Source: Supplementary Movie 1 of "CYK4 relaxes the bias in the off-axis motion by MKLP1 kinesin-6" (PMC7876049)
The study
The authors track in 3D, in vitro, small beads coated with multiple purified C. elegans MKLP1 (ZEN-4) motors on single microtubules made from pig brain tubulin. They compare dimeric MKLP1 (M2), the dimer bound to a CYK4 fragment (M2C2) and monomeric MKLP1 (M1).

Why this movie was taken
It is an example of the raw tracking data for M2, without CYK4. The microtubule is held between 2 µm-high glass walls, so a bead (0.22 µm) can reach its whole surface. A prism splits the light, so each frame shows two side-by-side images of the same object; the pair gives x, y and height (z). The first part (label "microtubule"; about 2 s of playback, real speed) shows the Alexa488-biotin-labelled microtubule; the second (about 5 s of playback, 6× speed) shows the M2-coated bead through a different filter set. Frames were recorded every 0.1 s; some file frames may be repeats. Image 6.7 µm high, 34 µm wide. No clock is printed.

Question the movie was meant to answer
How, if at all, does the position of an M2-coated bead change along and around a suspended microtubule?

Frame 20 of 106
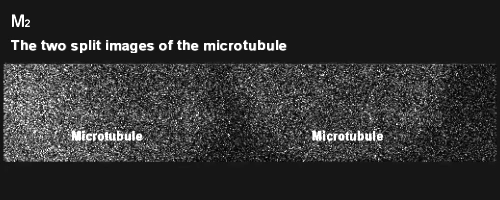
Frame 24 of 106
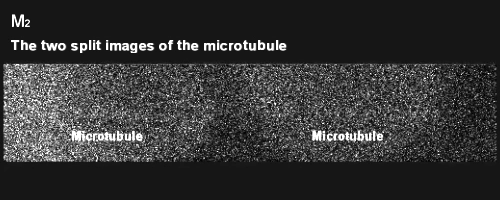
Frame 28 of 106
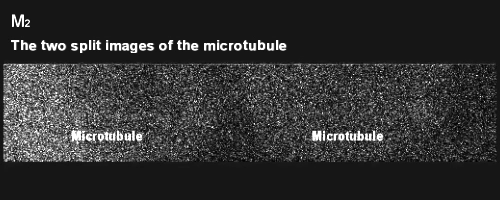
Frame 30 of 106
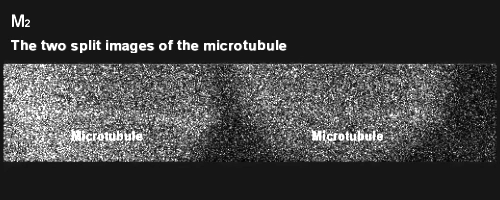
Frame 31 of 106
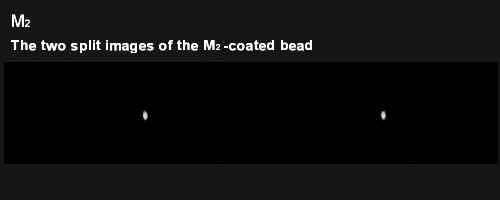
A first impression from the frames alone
The bead nearly stops circling while it keeps advancing, then resumes circling in the same sense. Frames, as measured for the summary (the final contact sheets stop at frame 31): the sideways and height swings nearly stall while the bead advances about 0.35 µm. That is more than half of its earlier 0.6 µm pitch. Established: kinesins step along the tubulin lattice and some can change protofilament. Inference: forward stepping and biased sidestepping by the MKLP1 team may be separable. A different set of engaged motors could hold the bead on one protofilament path, or a lattice defect or change in protofilament number could suppress sidestepping. A local obstacle is less likely to be the whole cause because forward travel continues. It is one event on one bead, so tracking error or chance variation in sidestepping remains possible.

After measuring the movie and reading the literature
Bead stops circling but keeps moving forward
In one filmed run, a bead pulled by kinesin-6 motors stopped winding around its microtubule for about a third of a micrometre while moving forward at unchanged speed, then wound on in the same direction; the source paper already reports and plots rotational pauses of this kind.

What could not be tested comes first. The movie holds one bead on one microtubule, there is no second movie, and the raw traces were not available. So neither the cause of the event nor its recurrence at one site can be tested.

A bead covered with dimeric kinesin-6 winds around a suspended microtubule because the motors sometimes step sideways as they walk. The first reader thought that late in the run the winding nearly stops while the walking continues. In this run (1 event, 1 bead) that is so.

I tracked both split images and rebuilt the orbit. The bead makes 3.4 regular turns in the first 1.95 um. In frames 77-85 it advances 0.35 um at unchanged speed with net rotation of 0.04 turn, where about 0.6 was expected. Rotation resumes in the same sense and becomes slow and uneven after frame 94. Thresholds and axis fits do not alter this. The angle wanders over 40 degrees, somewhat more than a fixed bead's noise (SD 6.3 degrees), so 'held on one protofilament path' is not shown.

Seen: forward motion and net rotation uncouple. Untested: which mechanism does it. No special mechanism is needed on the paper's average M2 values: half or more of simulated runs contain as little net rotation, and about one in ten a stretch as narrow. But this bead is smoother than average, at the low edge of the plotted M2 beads. With its own whole-run values the plateau appears in 3-4% of runs; shuffling its increments gives 0.5-2%, rising to 6-10% with four-frame blocks. With its early values it never appears, and step variance is 3.3-fold higher afterwards (p = 0.002). That hints at a change within the run, but the window and split were chosen after seeing the data. I put ordinary stochastic sidestepping at about 55%.

The paper already covers the kind of event. It says longitudinal motion is persistent while pauses and reversals are more frequent in rotation, for M2 as well as M2C2. In Supplementary Fig. 4, one of two M2 traces stops turning for about 1.5 s while it advances, and is classed mobile. The authors' trapped segments differ, because advance stops too. Fig. 6b is a glass-imposed version. The gliding-assay M2 trace shows no obvious plateau of this length, which is a small point against it being frequent. Related papers show variable or uncoupled rotation in other settings.

Side note: at the stated 6x playback this bead would move at a third of the reported speed, so the factor is probably wrong (inference).

Verdict: real, single event of a kind already reported; what is left as new is an unproven change of rotational regularity in one bead.

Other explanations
1. Change in the engaged motor team reduces leftward bias (about 22%). For: rotation is smooth before and more variable after (variance ratio 3.3), with another slow stretch at 94-106. Against: forward speed does not change. Motor number not measured; untested.
2. Local lattice feature, seam, defect, or obstacle on the left (about 15%). For: M2 held on one side by glass still advances (Fig. 6b); the authors name seam and defects for their full pauses. The event sector (phase 0.82-0.94 turn) is somewhat slow before (1.34 turns/um, 7 intervals) and slow after (0.46, 4 intervals). Against: the bead passes fully round in frames 86-94. Needs several beads over the same site; not possible.
3. Approach to the glass wall (about 3%). Against: a full turn follows; no wall visible in the bead channel.
4. Tracking or optical artefact, dimming or bent microtubule (about 5%). Against: same under three thresholds and four axis fits; bead stays on the circle; rotation resumes while dimming continues.
5. The paper's 'immobile' trapped state: excluded, forward motion does not slow.

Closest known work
PMC7876049 (source, opened): nearest known; same motor and assay, rotational pauses with continued advance stated and plotted. What is left as new: only the suggestion, from one bead, that rotation changed from smooth to uneven within a run at constant speed.
PMC9767927 (passages opened): ZEN-4-coated gold nanorods follow left-handed orbits on suspended microtubules; 13 of 49 gave the periodic signal tied to sideways displacement. Same motor; no plateau found in the passages read.
PMC4137274 (passages opened): dynein beads on microtubule bridges; single motors vary and reverse sideways more than teams. Different motor.
PMC6783262 (passages opened): multi-kinesin beads at a wall rotate without advancing, the converse uncoupling.
PMC9537190 (passages opened): outer-arm dynein beads turn one way; fluctuation of others attributed to few motors.

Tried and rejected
Threshold, axis tilt, off-circle excursion and dimming as sole causes. Full trapping (speed unchanged). Fixed angular bias of the optics as sole cause (the sector was crossed earlier at 1.34 turns/um). Constant walk with this bead's early parameters. Persistent memory in rotation as an explanation: autocorrelation weak. Literature searches for straight stretches within helical kinesin runs found none closer than the source.

